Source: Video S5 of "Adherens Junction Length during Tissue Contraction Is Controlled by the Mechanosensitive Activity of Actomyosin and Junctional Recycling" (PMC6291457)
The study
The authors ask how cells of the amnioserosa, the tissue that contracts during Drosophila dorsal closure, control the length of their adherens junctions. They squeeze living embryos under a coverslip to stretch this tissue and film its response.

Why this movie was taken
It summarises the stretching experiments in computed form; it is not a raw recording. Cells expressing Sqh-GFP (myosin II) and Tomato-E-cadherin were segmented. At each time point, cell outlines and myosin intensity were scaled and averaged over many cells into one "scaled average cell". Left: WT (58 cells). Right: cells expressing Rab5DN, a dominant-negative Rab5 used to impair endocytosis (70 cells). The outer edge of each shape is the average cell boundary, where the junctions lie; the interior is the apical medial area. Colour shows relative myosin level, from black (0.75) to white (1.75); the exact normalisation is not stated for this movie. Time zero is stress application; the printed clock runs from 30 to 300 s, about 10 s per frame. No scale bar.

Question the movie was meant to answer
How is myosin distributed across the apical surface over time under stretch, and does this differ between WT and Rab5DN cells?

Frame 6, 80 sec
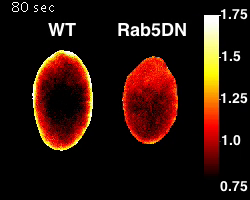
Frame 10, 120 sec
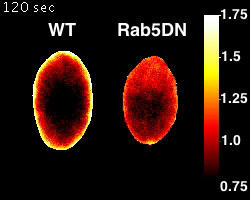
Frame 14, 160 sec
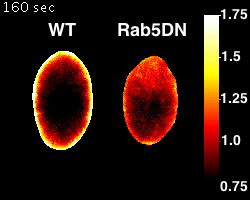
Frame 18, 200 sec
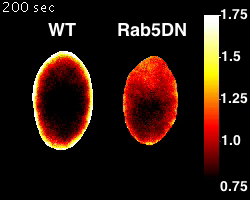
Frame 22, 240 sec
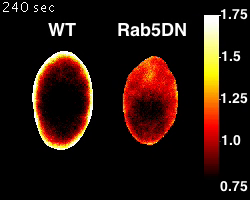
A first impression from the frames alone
Rab5DN medial myosin is polarised along the long axis, with a fairly abrupt transverse edge. Seen: one end keeps a myosin-rich cap while the mid-apex is depleted, and around 100 to 140 s the transition runs across the cell rather than following its rim. The same end stays enriched throughout. Unoriented, unsynchronised medial pulses averaged over 70 cells should tend to cancel. Inference: cells may share a planar bias relative to the embryo axis, a tissue gradient may exist, or impaired endocytosis may trap medial actomyosin at one side. A few bright cells or the orientation convention could also produce it.

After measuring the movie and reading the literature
Myosin sits toward one side in Rab5-blocked cells
In one average picture built from 70 fly amnioserosa cells (5 embryos) with Rab5 blocked, the contractile protein myosin is about a fifth stronger in the half facing one flank of the embryo; whether this is true cell polarity, the chance of few embryos, or tilted imaging was not tested and cannot be from the published material.

The tests that would settle this finding could not be run: no per-cell or per-embryo maps are published. The one partial test, on a single raw movie, was not significant. What follows is a firm pixel finding with an unsettled cause.

Amnioserosa cells carry a pulsing apical myosin network. Foci starting at random places should leave an average cell that looks alike at both ends. The Rab5DN average (70 cells, 5 embryos) does not: its upper medial half is brighter in 28 of 28 frames, by 0.15 early and about 0.20 late, on a level near 0.94. The frames re-measure the same cells. Both tips differ, so it is more than a shifted dark centre. The 'abrupt edge' is overstated: the boundary is roughly transverse at 100-160 s but falls over about a quarter of the cell length. WT leans the same way by only 0.03, with its centre clipped to black.

Images were aligned to the embryo's AP axis and myosin normalised to cell average, so the bright end faces one flank. The figures draw the same cap in unstretched Rab5DN cells and, weaker, after release. Stretch did not create it. No passage read comments on it, and embryo overlap between these sets is unknown.

I segmented the raw Rab5DN movie. During 30-300 s, 4 of 7 tracks are top-rich (mean +0.12 +/- 0.08): three strongly (+0.21 to +0.38), the others near zero or reversed. Over all stretch it is 7 of 11 (+0.10 +/- 0.05). The foci fraction before stretch is clearer, 7 of 8 tracks. But the same embryo shows a left-right difference of similar size that the 70-cell average lacks, so one embryo can lean any way. With 70 independent cells the spread would give an error of 0.024, well under the observed 0.185; with five embryos as the units it is about 0.09, and the bias is only about two errors wide. Chance sampling is not excluded.

Imaging tilt is also open: the raw movie's upper edge fades out of focus before stretch, and the WT release average is top-high in 26 of 27 frames, so the side is not unique to Rab5DN. Against this, raw stretched WT is top-high in 1 of 5 tracks, and the background is fairly flat in the Rab5DN movie. The Fig 2E kymograph seems inverted against its stills, so no left-right claim is made.

The nearest paper opened states that amnioserosa myosin has no directional bias. Six searches found no report of one. Trapping by failed endocytosis is untested.

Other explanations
1. Few embryos or clustered cells, with no general direction (about 0.30). For: 5 embryos, cells not independent, about 2 SEM at n = 5; 3 strong tracks of 7 carry the raw signal; a left-right bias of similar size in the same embryo. Against: Fig 5A and the release average lean the same way, though embryos may overlap.
2. Imaging tilt or tissue curvature (about 0.25). For: the upper edge in mmc8 fades out of focus before stretch; WT averages lean the same way. Against: in mmc8 during stretch the GFP row medians vary only 48-60 with no steep trend, and neighbouring cells differ in sign. Tilt itself was not tested.
3. Off-centre nucleus excluding GFP (about 0.04). For: dark discs in stretched WT; dark minimum 0.13-0.27 half-lengths below centroid; in mmc8 the darkest quarter is offset downward +0.060 +/- 0.031, 5/7 tracks. Against: the tip caps also differ.
4. Alignment placing the bright end up (about 0.03). No such step is described, but AP polarity handling is not spelled out.
5. Stretch-made bias, or medial actomyosin trapped by failed endocytosis (about 0.03). Origin by stretch is contradicted by Fig 5A; a rise from 0.15 to 0.20 under stretch is seen. Trapping is untested.
6. Clipping or repeated frames: rejected for Rab5DN (under 10% of medial pixels near black; values change frame to frame).

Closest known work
PMC6291457 (source, opened): draws the asymmetric map; no comment in the passages read.
PMC4656187 (opened, passages): nearest other paper. States that 'myosin distribution is not observed to have a directional bias in the amnioserosa' (zipper-YFP, unperturbed closure, used as a modelling assumption). Same tissue; no Rab5DN, no average-cell map. What would be left as new is a directional sub-cellular bias in Rab5DN cells, which is seen in one average and not established as biology.
Not opened, abstract openings only: PMC3077405 (Rab5DN and Rab11DN in dorsal closure), PMC7132776 (polarity of pulsatile apical actomyosin in abdominal larval cells), PMC5891590 (cell chirality, Myosin ID). PMC3077405 could contain relevant myosin images; unchecked.

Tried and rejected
First crop clipped the cell tops and gave a WT difference near zero; corrected in a check. First per-cell pass gave NaNs before stretch and different track counts (3/6 and 12/15); rerun in a check, where baseline and median values before stretch remain NaN and are unused. Positive control: an injected gradient was recovered as +0.078, so the raw measure can see a bias of that size. A step at the centroid (half-plane processing error) was looked for: the edge lies above the centroid, is graded and moves, so there is no sign of it. Raw WT: +0.085 +/- 0.085 (3/6) before, -0.138 +/- 0.091 (1/5) during stretch. Bootstrap, flips and per-embryo splits are impossible without per-cell maps. No calls remained to open further figures.

